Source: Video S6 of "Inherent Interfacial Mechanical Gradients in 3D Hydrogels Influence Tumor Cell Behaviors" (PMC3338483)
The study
The authors embed OSU-2 cells, human glioblastoma cells isolated from a patient tumour, in soft 3D Matrigel hydrogels (about 2 mm thick) supported on rigid glass. They ask whether a cell's distance from the glass affects its shape, actin organisation and migration, and they vary the Matrigel concentration (40, 55, 70 or 85% v/v).

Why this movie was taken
It is one of a set of live recordings made at a low plane (less than about 50 µm) and a high plane (more than about 500 µm) in each gel. This one is the high plane in 70% v/v Matrigel. Heights are measured from the lowest plane where cells were seen. Single panel: transmitted light in grey, with green fluorescence from CellTracker Green CMFDA, a dye loaded into the live cells before embedding; it is not a reporter of any signal. Imaging on a confocal microscope at 37°C and 5% CO2 began about 16 h after embedding, one image every 20 min for 12 h (36 frames). The methods say gel movement (swelling), seen in most experiments, was corrected by software alignment; some drift may remain. No clock or scale bar is visible in the frames supplied.

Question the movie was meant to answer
What shapes do the cells at this height take over time, and do they move through the gel, and if so how?

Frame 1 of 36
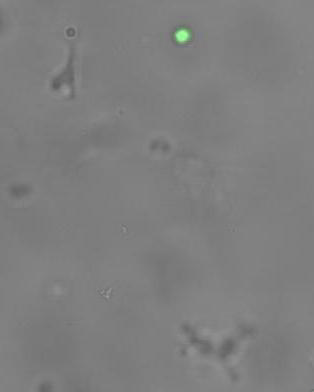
Glioblastoma cells are suspended here in a soft mesh of laminin, collagen IV and other basement-membrane proteins, more than 500 µm above the lowest cells and so probably beyond the mechanical reach of the rigid glass. In other 3D matrices, such cells grip ligands through integrins, push out actin-driven protrusions, and pull with actomyosin, squeezing through pores or digesting a path with proteases. Anchorage that yields under traction may favour rounded bodies or thin processes over broad, stress-fibre-rich lamellae. The movie tests which shapes cells hold at this height, and whether protrusion becomes net movement.

About 16 h after embedding, shapes are already mixed. One cell shows CMFDA brightly and is compact and round, with no visible protrusion; it could be unspread, rounded for division or dying, since one frame cannot separate these. Another, two-lobed body tapers into a single long process, suggesting a polarised cell, while a branched, knobbly structure with several arms could be one protrusive cell or a few touching cells. Neither shows detectable dye, so their identity as live cells rests on shape. A confocal fluorescence section can miss cells that transmitted light still shows, so missing dye may mean another depth as easily as uneven loading. Blurred bodies probably lie at other depths. Migration cannot yet be judged.

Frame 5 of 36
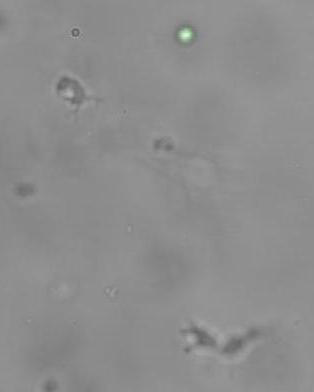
The tapered cell has reversed its polarity: over these 80 minutes it gave up its long process and began probing away from it. The process held its width and most of its length for 40 minutes, then was gone within a single 20-minute interval, leaving a rounded, two-lobed body that put out fine spikes on its far side and flank. So quick a loss suggests that adhesions at the tip let go and actomyosin contraction drew the process in, though a matrix that yielded under load would look similar; in soft reticular collagen, fibroblast adhesions fail and retract in this way (PMC4643399). The body has shifted only about half its width away from the old process, beyond the shared drift, so this is mostly repolarisation, not yet sustained migration.

The branched structure now reads better as two cells meeting end to end: its lower arm withdrew, while the left partner sharpened spiky protrusions and the right one became a smoother spindle. Such active remodelling shows that these cells are alive despite undetectable dye. The round cell made no protrusions. Its CMFDA signal fell, probably because the focal plane drifted off it, since a nearby gel particle changed focus over the same frames; bleaching or dye loss could add to this.

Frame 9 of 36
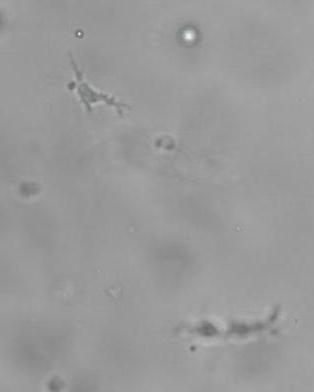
The repolarised cell has turned its fine spikes into pulling arms and begun to advance. Within 20 minutes, it changed from a rounded body to a star with slender processes on three sides, one of them regrown along the line of the lost process. The arm on its flank, roughly at right angles to the former process, then lengthened, branched and thickened, and the body narrowed into it, moving nearly half a body width beyond the shared drift. This fits mesenchymal-style movement, with adhesive branches gripping while actomyosin draws the body forward, though neither is labelled. The regrown arm still trails behind, so the cell has not fully released its rear. The dark knob at the rear is one lobe of the earlier two-lobed body, now separated from the main mass as that moved away, so it is probably cell material rather than foreign debris.

The pair pulled from a V into a nearly straight line as the right cell extended and forked its outer tip, probably under tension between the two ends. The left cell lost its spikes, then began a faint new outward process; the dot beside it stayed behind, so it may never have been a live spike tip.

The round cell stays inert, and its CMFDA signal is now almost gone. The nearby gel particle has continued to change focus, so drift of the optical section is the likeliest reason.

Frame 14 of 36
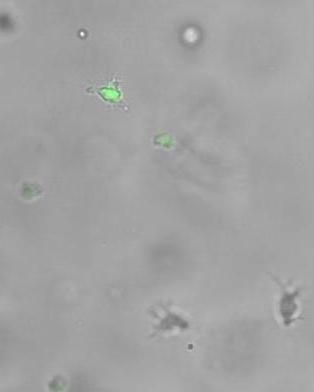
The joined pair has come apart, and each cell now migrates away from the other. Their contact parted within the first 20 minutes of this interval, supporting the earlier idea of tension across it. The right cell pulled its forked outer arms into a compact, spiky body, while the left regrew branching spikes on its outer side. Each moved roughly one body length in nearly opposite directions, which shared drift cannot explain. Contact repulsion is possible, and so is late separation of sister cells, but no division was seen and opposing traction is enough.

The tapered cell completed a pull-and-release step. While its front tip barely moved, the body became a spindle, lost its side and rear arms and drew about one body width toward the tip, mostly within 40 minutes. The front arm itself then withdrew within 20 minutes, and the cell rounded up with fine new spikes on its flank. The rear knob was dragged along nearly as far as the body, so it is attached to the cell.

CMFDA became detectable in this cell and several rounded ones as it disappeared from the first. Cells cannot remake the dye, and a gel particle changed focus at the same time, so the optical section has probably moved to another depth.

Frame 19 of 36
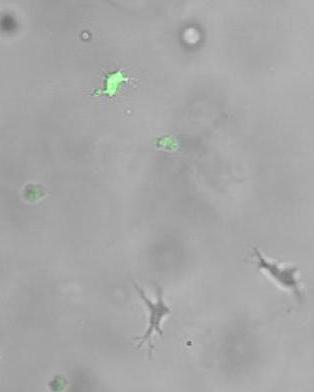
Protrusion becomes translocation in the right cell of the former pair, which turns as it goes. Over about an hour it built one of its thin processes into a thick, branched arm while the body already moved sideways; then, within one 20-minute interval, the body stretched into that arm as a spindle with a fine forked front and a trailing tail. Over the whole interval it travelled most of a body length beyond drift, probably because front adhesions held while rear contraction and release brought up the body. Its path turned sideways to the pair's axis, so lasting repulsion from its former partner now looks less likely.

The left cell lost its blunt rear and stretched between long arms at opposite ends. Competing traction probably limits its displacement to about half a body length.

The formerly tapered cell re-elongated on another side and advanced about half a body width. CMFDA extends into its still-attached knob, supporting cellular material. Its dye brightened, but so did that of the rounded cells, some proportionally more, so the optical section moving onto them explains this better than a change in the cells. The rounded cells still have no arms. Beside one of them, a broad blurred structure keeps changing outline; it could be another protrusive cell at a different depth.

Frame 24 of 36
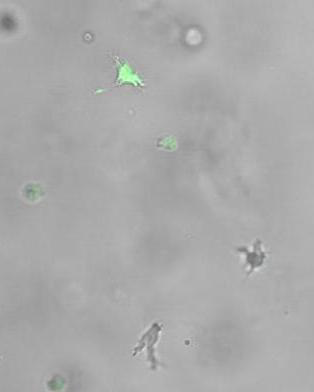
The left cell of the former pair has resolved its tug-of-war. Over about an hour it gave up its rear arms one after the other, and its body then slid roughly one body width into the opposite, forked arm, well beyond drift. This supports the idea that competing traction had held it. The fork has thickened into two stout branches, so the cell may now face a new contest between two fronts.

The right cell completed another pull-and-release step: its tail retracted, the body shortened toward the forked front, and new spikes then appeared around a compact, star-shaped body. The tapered cell went through a similar cycle earlier, suggesting a shared way of moving in repeated steps that allows re-steering.

The tapered cell advanced modestly while broadening into a triangle with two spiky corners. Its dye-filled knob stayed nearly in place as the link stretched to a thread, so this rear attachment probably remains anchored to the matrix. The rounded cells neither extended arms nor moved beyond drift.

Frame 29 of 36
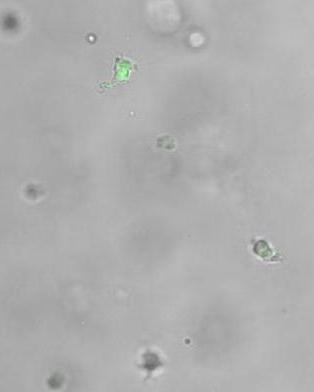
The left cell of the former pair settled its contest between two fronts, losing one branch of its fork within about 40 minutes. Its body then drew into the surviving branch, trailing a thin tail, and contracted into a compact body with fine new spikes. All three motile cells have now shown this pull-and-release step.

The right cell tested several directions before choosing one. A long lower process grew and withdrew while spikes on its outer side became arms; the body then shifted about half its width toward them and rounded, keeping one short arm. CMFDA is now detectable in it while the rounded cells dim. A gel particle shows that the focal plane is drifting again, so this cell probably lies at a different depth, or has thickened or moved in depth, rather than gained dye.

The tapered cell lost a leading corner, stopped advancing and slipped slightly sideways. Its link to the knob thickened and roughened again, so this rear attachment is probably a living process that can rebuild, rather than a passive tether. The rounded cells still extended no arms. Next to the first of them a large blurred body has come into view, where none was visible earlier at similar focus; it is probably another cell arriving at a different depth.

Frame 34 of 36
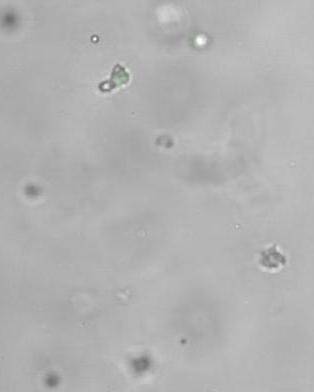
The formerly tapered cell is backing up toward its rear attachment. The process there, which carries only faint dye, swelled into a rounded, clear lobe within 20 minutes and then held its place, while the body lost its spikes, shrank and moved about a third of its width toward it, against the local drift. This supports a living, anchored process. Probably the front adhesions failed and contraction pulled the body back. The lobe holds much less CMFDA than the body, and a smaller clear swelling formed at the former leading corner, so bleb-like swelling fits better than a spiky new front, although the lobe may lie partly outside the optical section. U87 glioma cells confined to narrow tracks also shuttle back and forth by actomyosin contraction (PMC3972233).

The right cell of the former pair finished another pull-and-release step. Over about 80 minutes its body drew roughly half a length into the short arm, whose tip barely advanced, then became compact with knobby projections. The left cell stretched into a spindle within 20 minutes but shortened again with little net gain, so not every elongation yields a step.

CMFDA faded in the right cell although it stayed compact, and focus continued to drift, so depth explains its brief brightening better than rounding. The rounded cells still extended no arms.

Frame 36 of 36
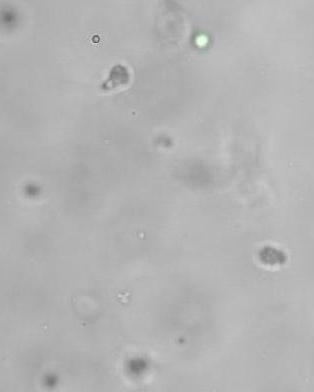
The two cells in best focus end the movie contracted, between steps rather than advancing. The formerly tapered cell's lobe kept its size for 20 minutes, then shrank to a narrow stub within the last 20, while its body became smoother and rounder, with little further displacement beyond drift. The lobe therefore did not become a front that pulled the cell along. A bleb-like swelling being retracted, probably by actomyosin contraction, now fits better, although the focus shifted too.

The right cell of the former pair lost its knobby projections within 20 minutes and became a smooth oval, probably by withdrawing them; slight defocus may exaggerate this. The left cell stayed compact without clear net movement. Long arms were visible early in the movie at a similar focus, so their absence now is probably real.

CMFDA faded in the tapered cell as it returned in the first rounded cell, and the gel particle regained its early appearance. The optical section has therefore come back near its starting depth, which rules out complete dye loss from that cell. Across 12 hours, the motile cells alternated between compact, star and spindle shapes, moving in reversible pull-and-release steps, whereas the rounded cells never visibly extended arms; their viability remains unproven.

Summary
OSU-2 cells high in this gel move by gripping the matrix with thin arms, drawing the body into one, then releasing the rear. Adhesion and actomyosin contraction probably drive this, but neither is labelled. By 1 h the tapered cell had withdrawn its long process, by 80 min it had spiked elsewhere, and by 1 h 40 min it was a star that then began to advance. Two joined cells straightened into a line by 2 h 40 min and separated by 3 h. The right cell then turned and moved most of a body length by 6 h. The left stalled between opposed arms until it gave up its rear ones by about 7 h, then resolved a forked front by 9 h 20 min. Each motile cell repeatedly became compact before extending again, often in another direction. By 11 h the tapered cell had partly backed toward its rear attachment, and by 11 h 40 min all three were compact. Several rounded cells never visibly extended arms. CMFDA came and went because the optical section drifted through the gel and came back: a gel particle defocused and recovered, and the first rounded cell lost and regained its signal. The dye therefore tracks depth here, neither activity nor viability.

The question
Partly answered. Three cells clearly alternate among compact, star and spindle shapes with slender, branching arms (frames 9, 19, 29 and 36), while others stay rounded. The three motile cells also translocate: between frames 1 and 36 each moved at least about one body length beyond local drift, the right cell of the pair two to three. They move singly after the pair parts, by intermittent, re-steerable protrusion, pulling and rear release, resembling mesenchymal migration (frames 9 to 29). Reversal and stalling reduce net progress. The movie does not show adhesions, forces or proteolysis, and misses movement in depth. The low-plane recording in the same gel shows longer, smoother spindles trailing thin, straight tails, so shape differs between these two fields; one field at each height cannot show that height is the cause.

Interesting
1. All three motile cells passed through compact phases between steps, often followed by a new direction. Contraction may erase the old front and allow re-steering. The sequence is clear; this role is a moderately confident guess. Test with live F-actin and myosin II reporters, and partial myosin inhibition.

2. The tapered cell kept a rear knob that began as a lobe of its body in frame 1, was dragged along, then stayed put while its link thinned, rebuilt and swelled before the cell backed up (frames 9 to 36). It may be an anchored process that can redirect the cell. U87 glioma cells on narrow tracks reverse through actomyosin contraction (PMC3972233). Confidence is moderate to low, from one cell. Test with an adhesion reporter, bead-based matrix-displacement mapping and laser cutting of the link.

3. Rounded and motile cells coexisted for 12 h without the rounded ones visibly extending arms. This could reflect dead or damaged cells, local matrix differences or distinct cell states. In the high-plane recording in 85% gel, a spiky cell rounds for about two hours and then seems to put out a faint arm, so rounding need not be permanent. The split is clear within this small sample; its cause is unknown. Test with a viability dye, a nuclear marker, local matrix imaging and longer tracking with focus locked to the gel.

